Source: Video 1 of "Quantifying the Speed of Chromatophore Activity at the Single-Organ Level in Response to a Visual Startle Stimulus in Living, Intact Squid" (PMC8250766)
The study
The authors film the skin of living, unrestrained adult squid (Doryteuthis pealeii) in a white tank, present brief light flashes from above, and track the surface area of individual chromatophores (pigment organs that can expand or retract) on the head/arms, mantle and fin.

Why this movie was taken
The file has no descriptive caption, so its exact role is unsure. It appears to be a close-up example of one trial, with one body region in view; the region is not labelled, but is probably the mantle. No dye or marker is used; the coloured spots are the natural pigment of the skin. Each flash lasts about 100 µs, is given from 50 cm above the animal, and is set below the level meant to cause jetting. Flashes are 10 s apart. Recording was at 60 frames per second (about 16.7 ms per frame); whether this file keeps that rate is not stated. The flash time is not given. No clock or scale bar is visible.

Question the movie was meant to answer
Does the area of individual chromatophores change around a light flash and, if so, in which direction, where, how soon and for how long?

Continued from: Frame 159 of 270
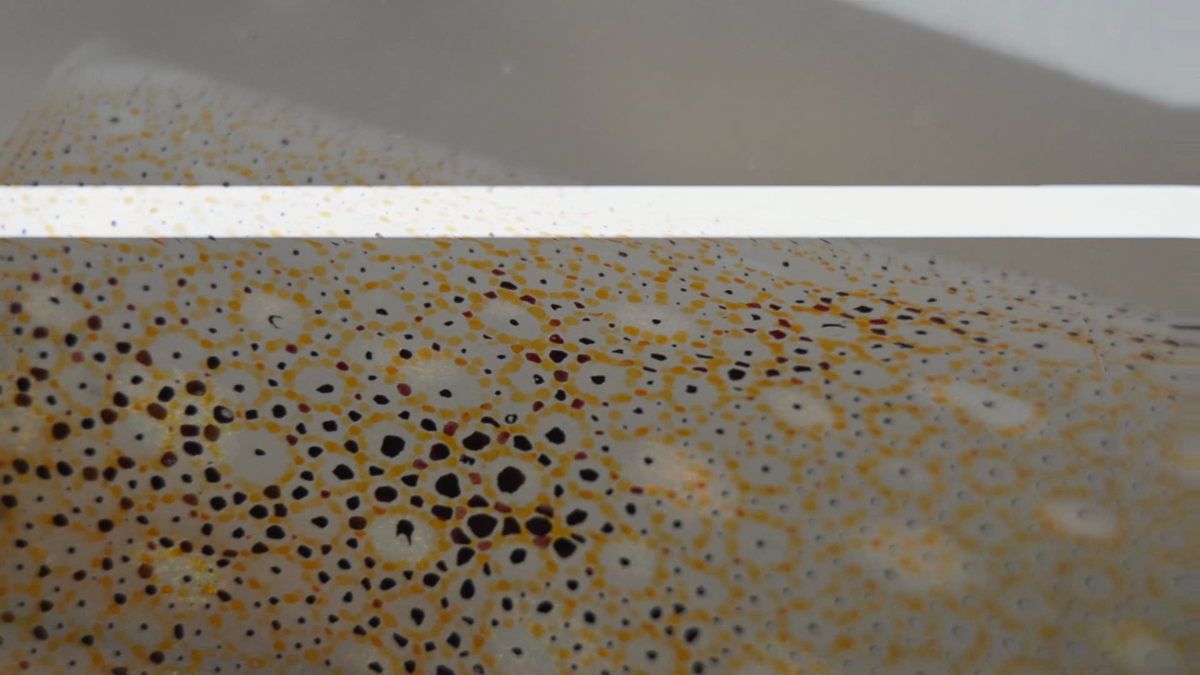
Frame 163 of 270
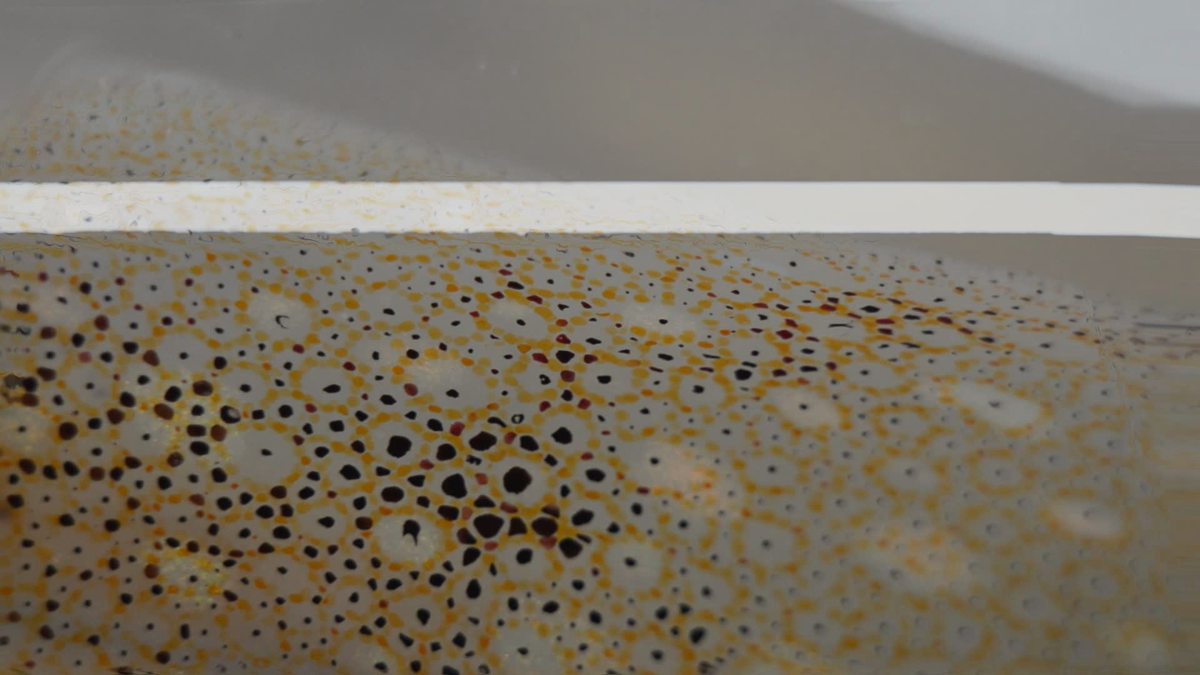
The squid's chromatophores still show no response just after the flash. From frame 159 to 163 the large brown discs at the cluster's centre, the notched sacs, the red and yellow organs and the distant pinpoints keep their areas while the skin slides on together, so their radial muscles are probably still under pre-flash motor drive.

The exposed strip peaks at frame 160 and then fades, so that frame is the zero for latency. Smearing returns by 162 to 163, as expected of interpolated frames.

The strip took eight equal steps to build, so one real camera frame spans eight file frames. At 60 real frames per second, each file frame is about 2.1 ms and frame 163 is only about 6 ms after the flash, probably too soon for the eye-brain-muscle pathway. Because frame 163 is a blend, it adds no independent view of the skin beyond the camera frames on either side.

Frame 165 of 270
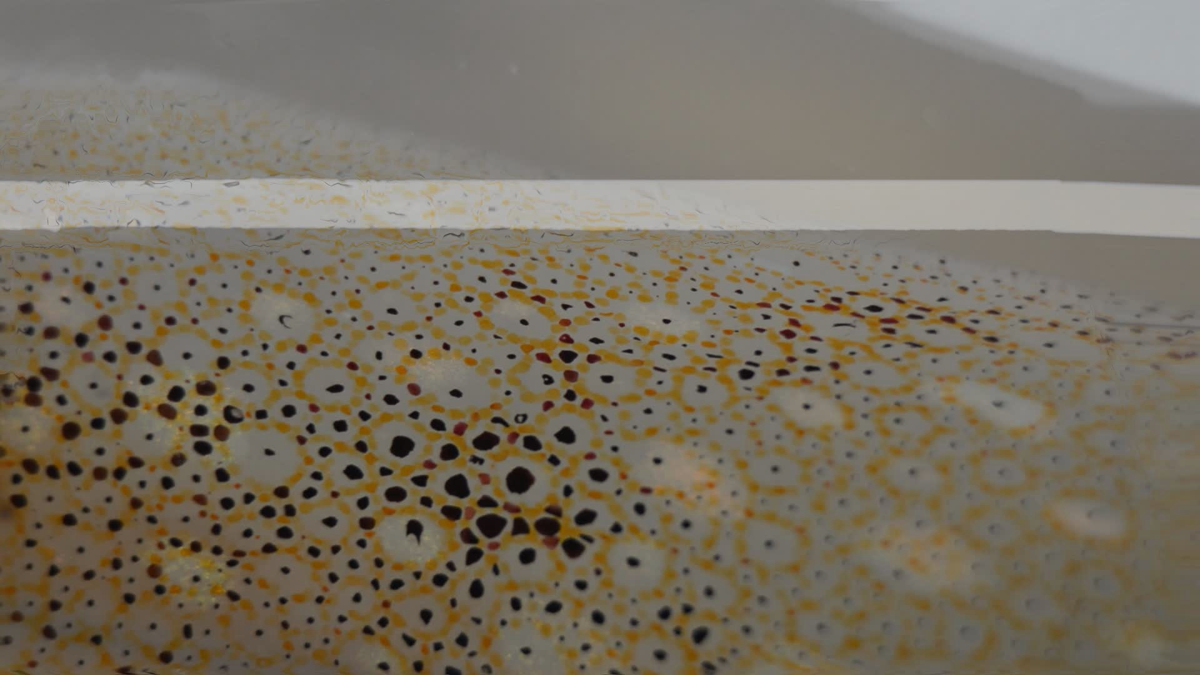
The squid's chromatophores remain in their pre-flash state, with no response yet. From frame 163 to 165 the large brown discs at the cluster's centre, the notched sacs, the red and yellow organs and the distant pinpoints keep their areas and outlines. Their spacing also holds as the skin drifts, so neither the radial muscles nor the mantle wall has visibly changed its pull.

On the earlier estimate, frame 165 lies only about 10 ms after the flash, so the signal is probably still in the eye, the brain or the motor nerves. Because these are probably interpolated frames, they should already lean toward the next real camera frame. The lack of any growth or shrinkage therefore hints that this next frame, about 17 ms after the flash, will show little response either, though a very small change could be hidden.

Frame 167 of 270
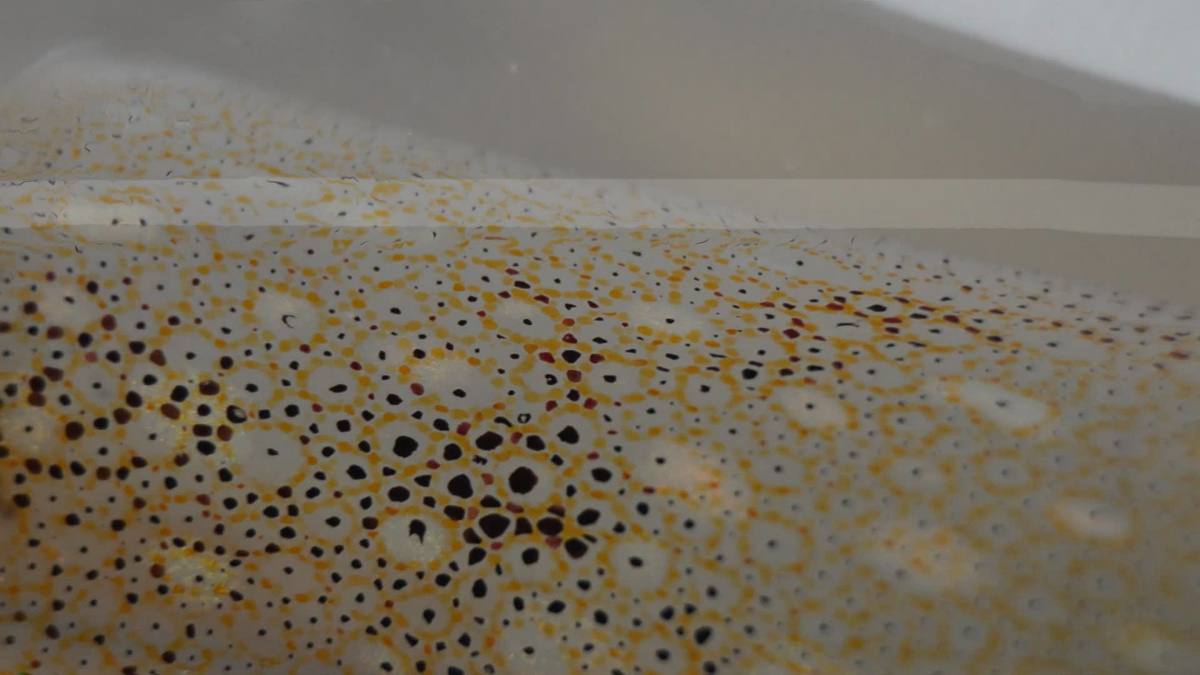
The squid's chromatophores still have not answered the flash, even though this frame should nearly match the first real camera frame after it, about 15 ms on the earlier estimate. From frame 165 to 167 the large brown discs at the cluster's centre, the notched sacs, the red and yellow organs and the distant pinpoints keep their areas while the skin drifts on together. Radial muscle pull therefore still balances sac recoil as it did before the flash.

As the exposed strip fades, the skin it hid is visible again, and its brown organs are pinpoints like their neighbours, with no sign of a local response there.

The hint from frame 165 now has firmer support: any visible response probably takes longer than about one real frame. That fits a signal still travelling from eye through brain to muscle, or muscles only beginning to develop force, though a very small area change could be missed.

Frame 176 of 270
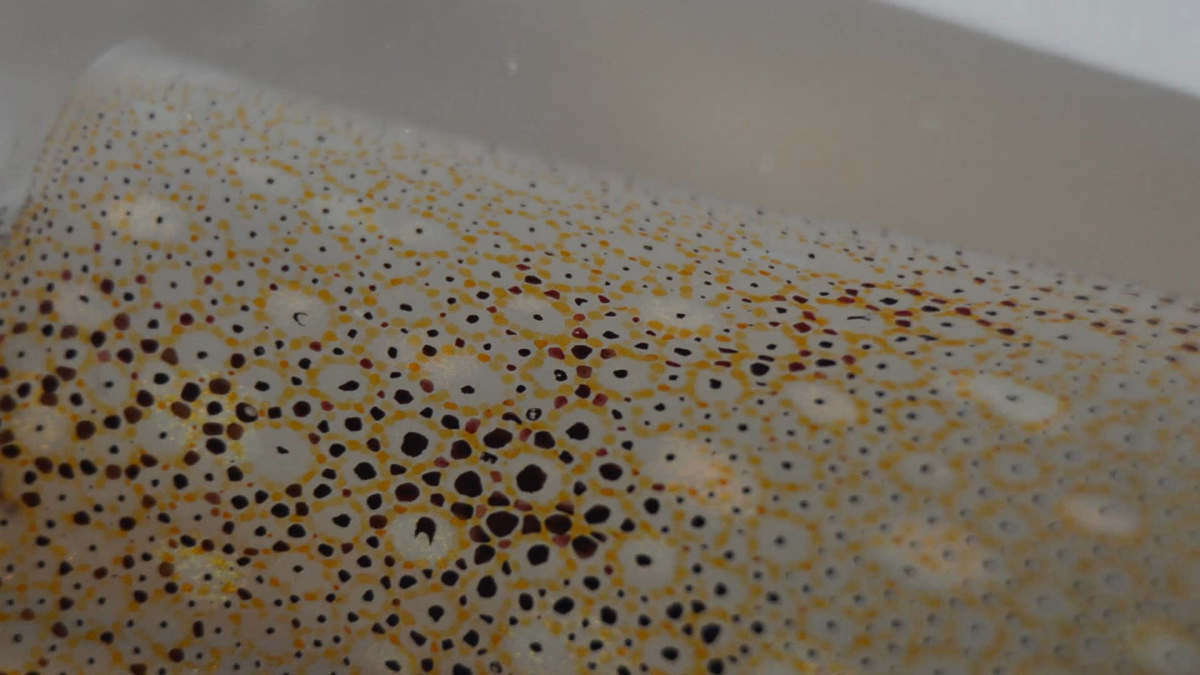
The squid's brown chromatophores are beginning to expand, probably the first visible answer to the flash. From frame 167 to 176, many partly open sacs gain area, both in the central cluster, by about a fifth, and in the neighbouring group toward the mantle's shaded side. Many pinpoints enlarge in the same step; they are still small, but their median area nearly doubles. Several red organs also look fuller, and the notched sac below the cluster thickens. Yellow organs show no clear change.

The organs keep their spacing to within half a percent as the skin drifts, so stretching or magnification cannot explain the growth. More motor drive is probably making the radial muscles pull harder against sac elasticity, and it reaches open and closed organs within the same camera frame.

The dark area is still flat at frame 168 and clearly larger by frame 176, so the onset lies between about 17 and 33 ms after the flash at 60 real frames per second; the smooth growth between is interpolation. Earlier fluctuations involved small subsets at different times; this broader, same-direction change fits a shared visual command better, but it is still small.

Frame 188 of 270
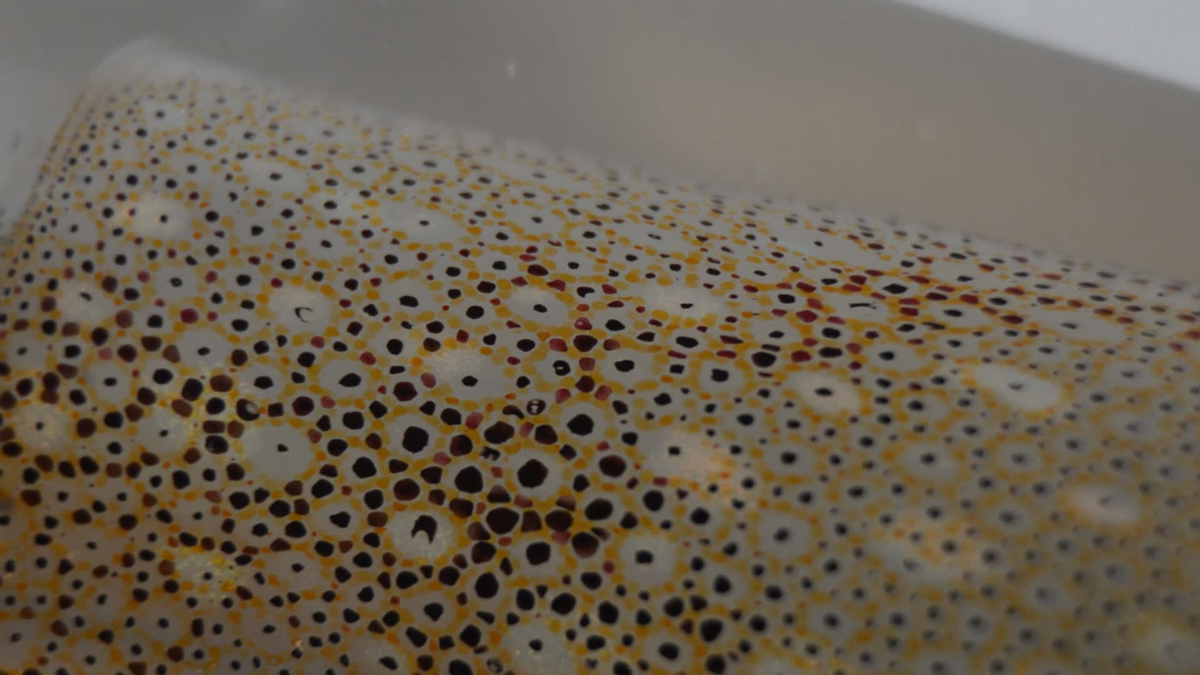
The squid's skin is now answering with a widespread expansion. From frame 176 to 188 pinpoints in many pale territories become clear discs, toward the mantle's upper edge and across the previously pale skin beside the cluster, their median area roughly tripling again, and many red organs fill out. Most cluster organs also grow, but the very largest central discs change little, and a few small or slit-like sacs barely open. Yellow organs now look slightly fuller as well, by perhaps a fifth.

Motor drive is therefore probably rising across many units at once, pulling radial muscles against sac elasticity. This fits a shared visual command much better than the earlier local fluctuations. Why the largest discs lag is not clear; their drive may arrive later, or more force may be needed to stretch a sac that is already open.

The growth runs on through the interval, roughly 33 to 58 ms after the flash at 60 real frames per second, without an obvious stop. Organ spacing changes by only about one percent, so the mantle is not visibly jetting.

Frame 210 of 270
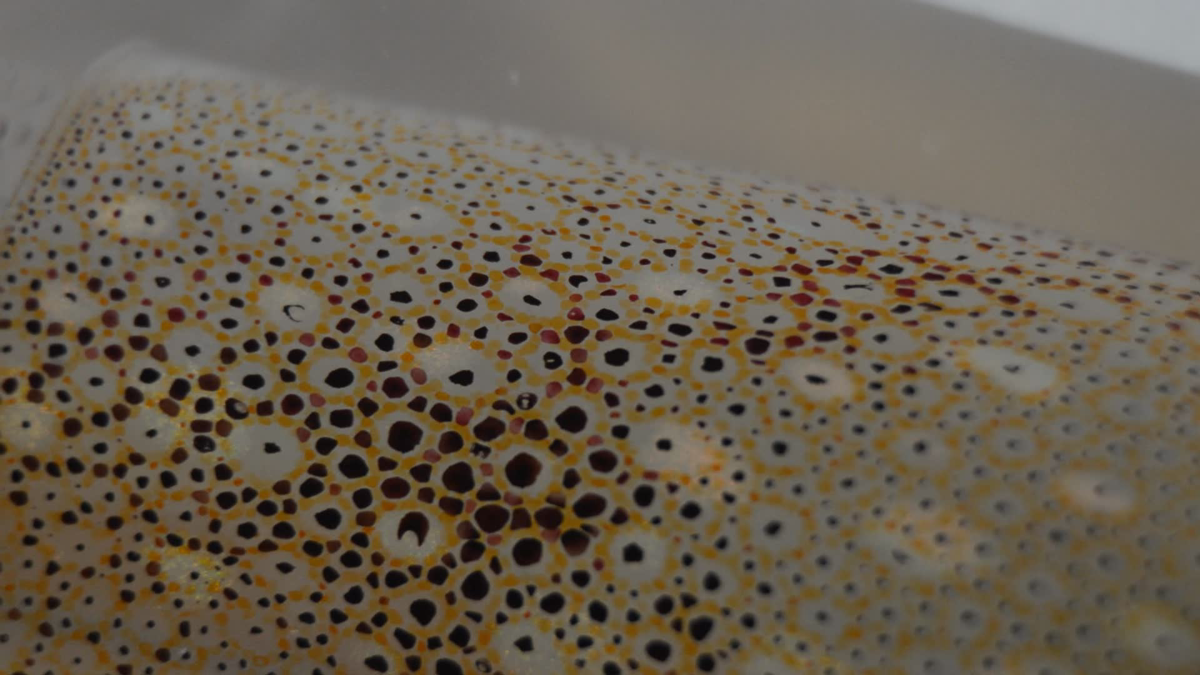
The squid's response peaks and then becomes regional. Expansion continues across the whole skin to about frame 200, roughly 83 ms after the flash at 60 real frames per second, when outlying brown organs have reached several times their pre-flash area. From there the paths part: the outlying organs toward the upper edge and shaded end of the mantle begin to retract, the smallest losing about a quarter by frame 208, while the big discs of the central cluster stay open or widen further. The disc alone in its pale territory and its large neighbour above grow mostly between frames 192 and 208, roughly 67 to 100 ms, then hold.

The notched sac broadens without closing its notch, and discs show a browner, more translucent interior, as expected when the same pigment is stretched thinner. Many yellow organs are about a quarter to a third larger at the peak, more than the few percent of scale change could give, so they probably join weakly; they are shrinking again by frame 210.

Probably motor drive to the cluster units is stronger or longer lasting, while elsewhere a brief burst is already fading and sac elasticity is winning.

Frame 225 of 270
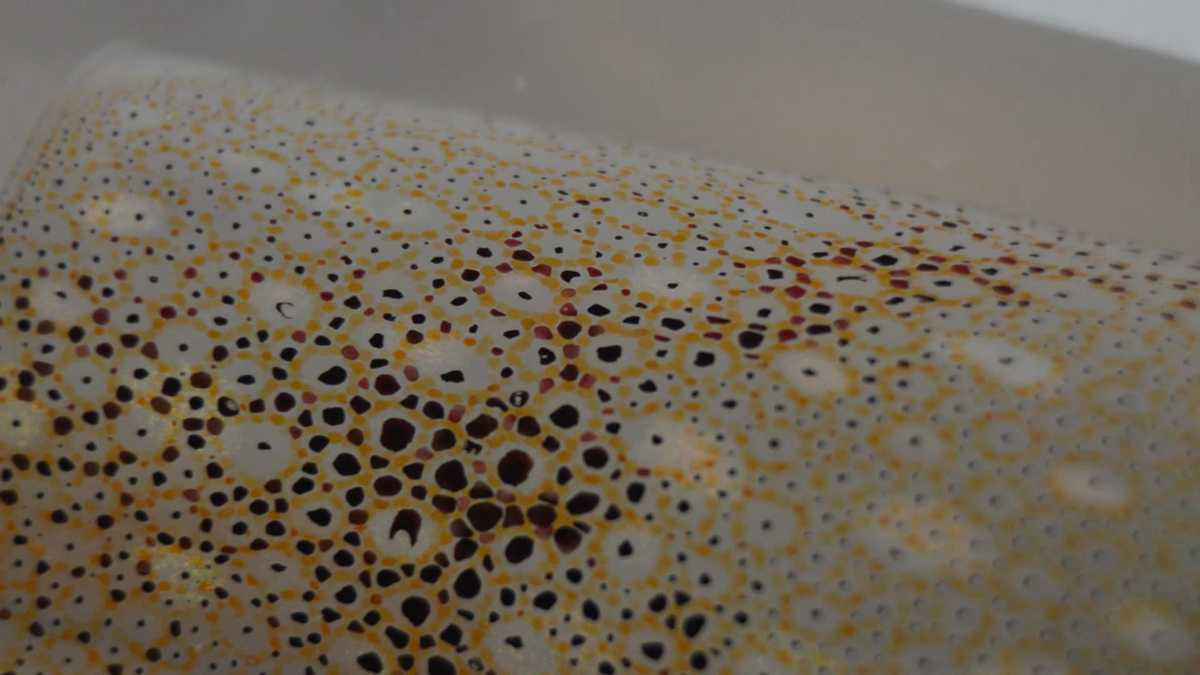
The mantle is now ending the main flash response unevenly: outlying brown chromatophores retract while the central cluster stays expanded. The isolated organs in pale territories flanking the cluster lose area, one just beyond its lower side going from a clear disc to a small, irregular sac, and many outlying organs toward the upper edge and shaded end return toward pinpoints. In the cluster the isolated central disc, its large neighbour above and the notched sac hold their size, while several others give up roughly a tenth to a fifth and then stop. The yellow organs lose most of their slight gain, and the red ones stay full.

Because neighbours in the same focus behave differently and outlines stay sharp, defocus cannot explain this. Most of the loss comes by about frame 216, roughly 117 ms after the flash at 60 real frames per second, then slows. Motor drive to those units has probably fallen, letting sac elasticity close them, whereas cluster units probably keep a stronger tonic drive. Response duration therefore seems to differ between chromatophores more than direction does.

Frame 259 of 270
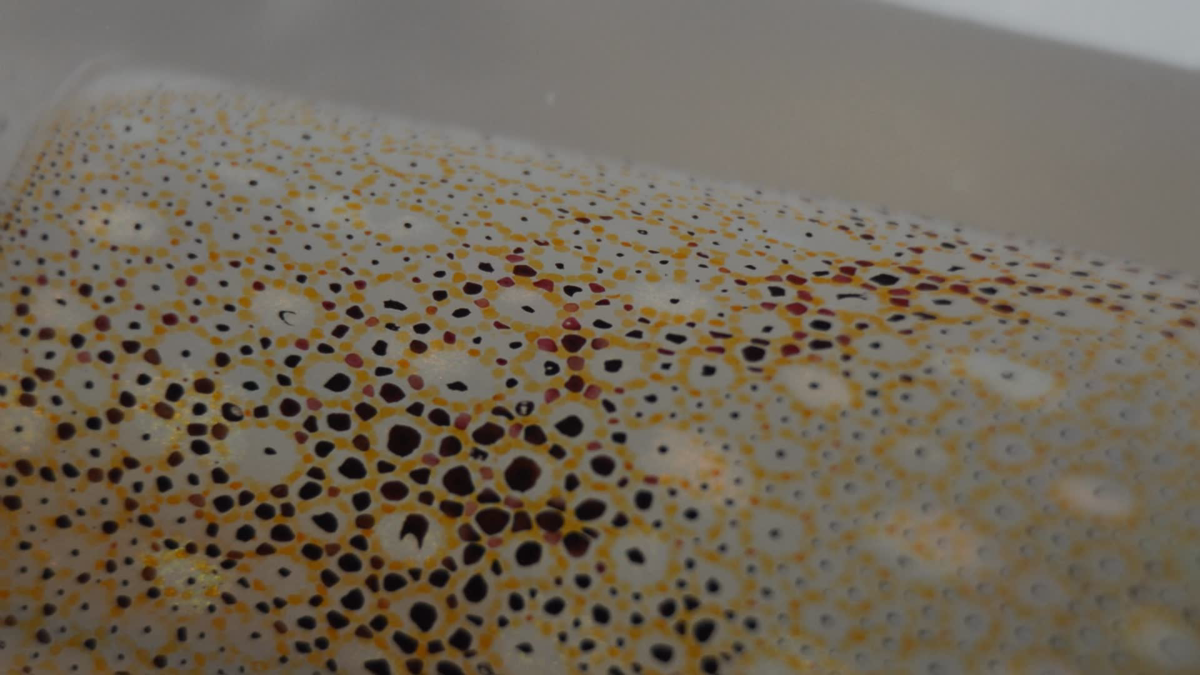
The squid's skin makes a second, smaller expansion and then relaxes. After frame 225 many outlying brown chromatophores that had been closing open again, about half of them visibly, with a peak near frames 240 to 248, roughly 170 to 180 ms after the flash at 60 real frames per second. Others, including some isolated organs beside the cluster, keep shrinking. The cluster stays open through this time and the red organs stay full, while the yellow ones sit close to their resting size.

By frame 259 the rebound has faded: the outlying organs are back near or below their size at frame 225, the notched sac narrows, and the large discs in the cluster, including the isolated central one, are just starting to lose a little area.

Motor drive to many units has therefore probably risen briefly a second time. It could be a second wave of the response, or a return of the spontaneous fluctuation seen before the flash; its spread over many outlying organs favours a shared drive, but one trial cannot decide. Organ spacing changes by about one percent as the skin drifts, so still no jetting contraction is evident.

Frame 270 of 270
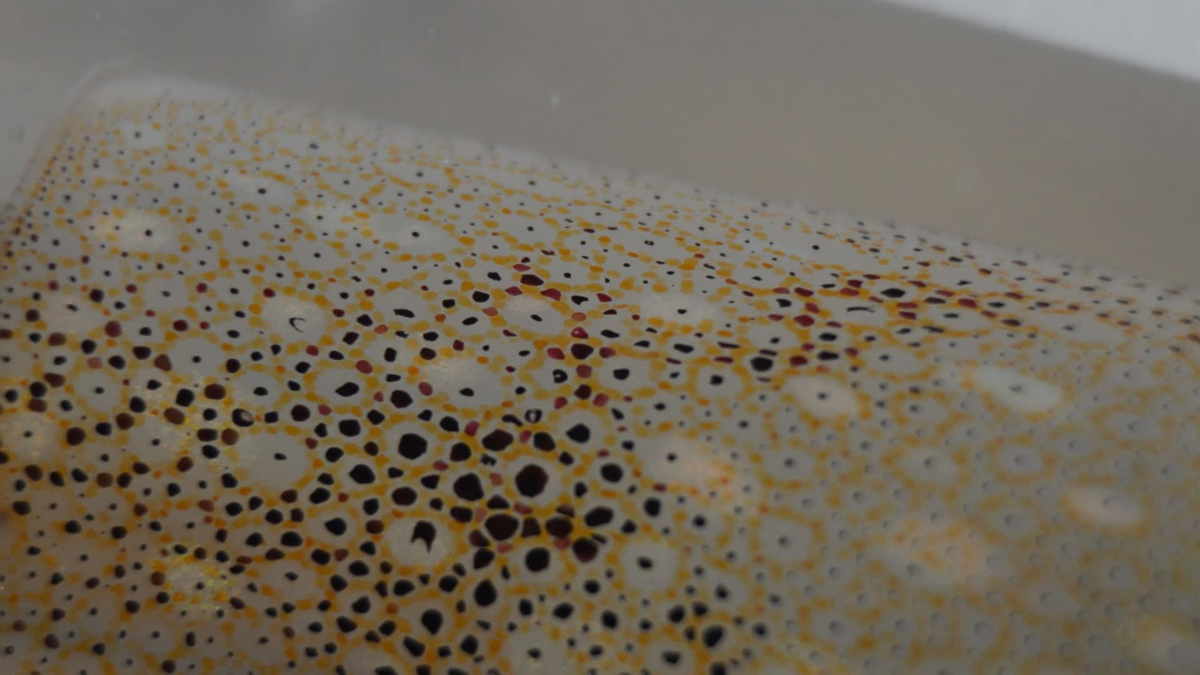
The chromatophores are relaxing together when the clip ends, roughly 230 ms after the flash at 60 real frames per second. From frame 259 to 270 most of the cluster loses area, the isolated central disc by about a tenth, its large neighbour above by more, and the notched sac narrows further. The outlying sacs shrink again and many red organs are smaller too; yellow organs show no clear change. Organ spacing holds as the skin drifts. Motor drive is probably falling across many units, letting sac elasticity close them, and the cluster's loss is steepest up to about frame 264.

Taken together, the movie shows brown and red chromatophores, and weakly the yellow ones, expanding after the flash, first visibly between about 17 and 33 ms and with a peak near 83 ms. Many outlying organs have retracted by about 120 to 135 ms and reopen partly near 170 ms, whereas the cluster stays expanded until about 200 ms. At the end the cluster is still more than a third above its pre-flash area, so full recovery lies beyond the clip, and spontaneous fluctuation may contribute to the late changes.

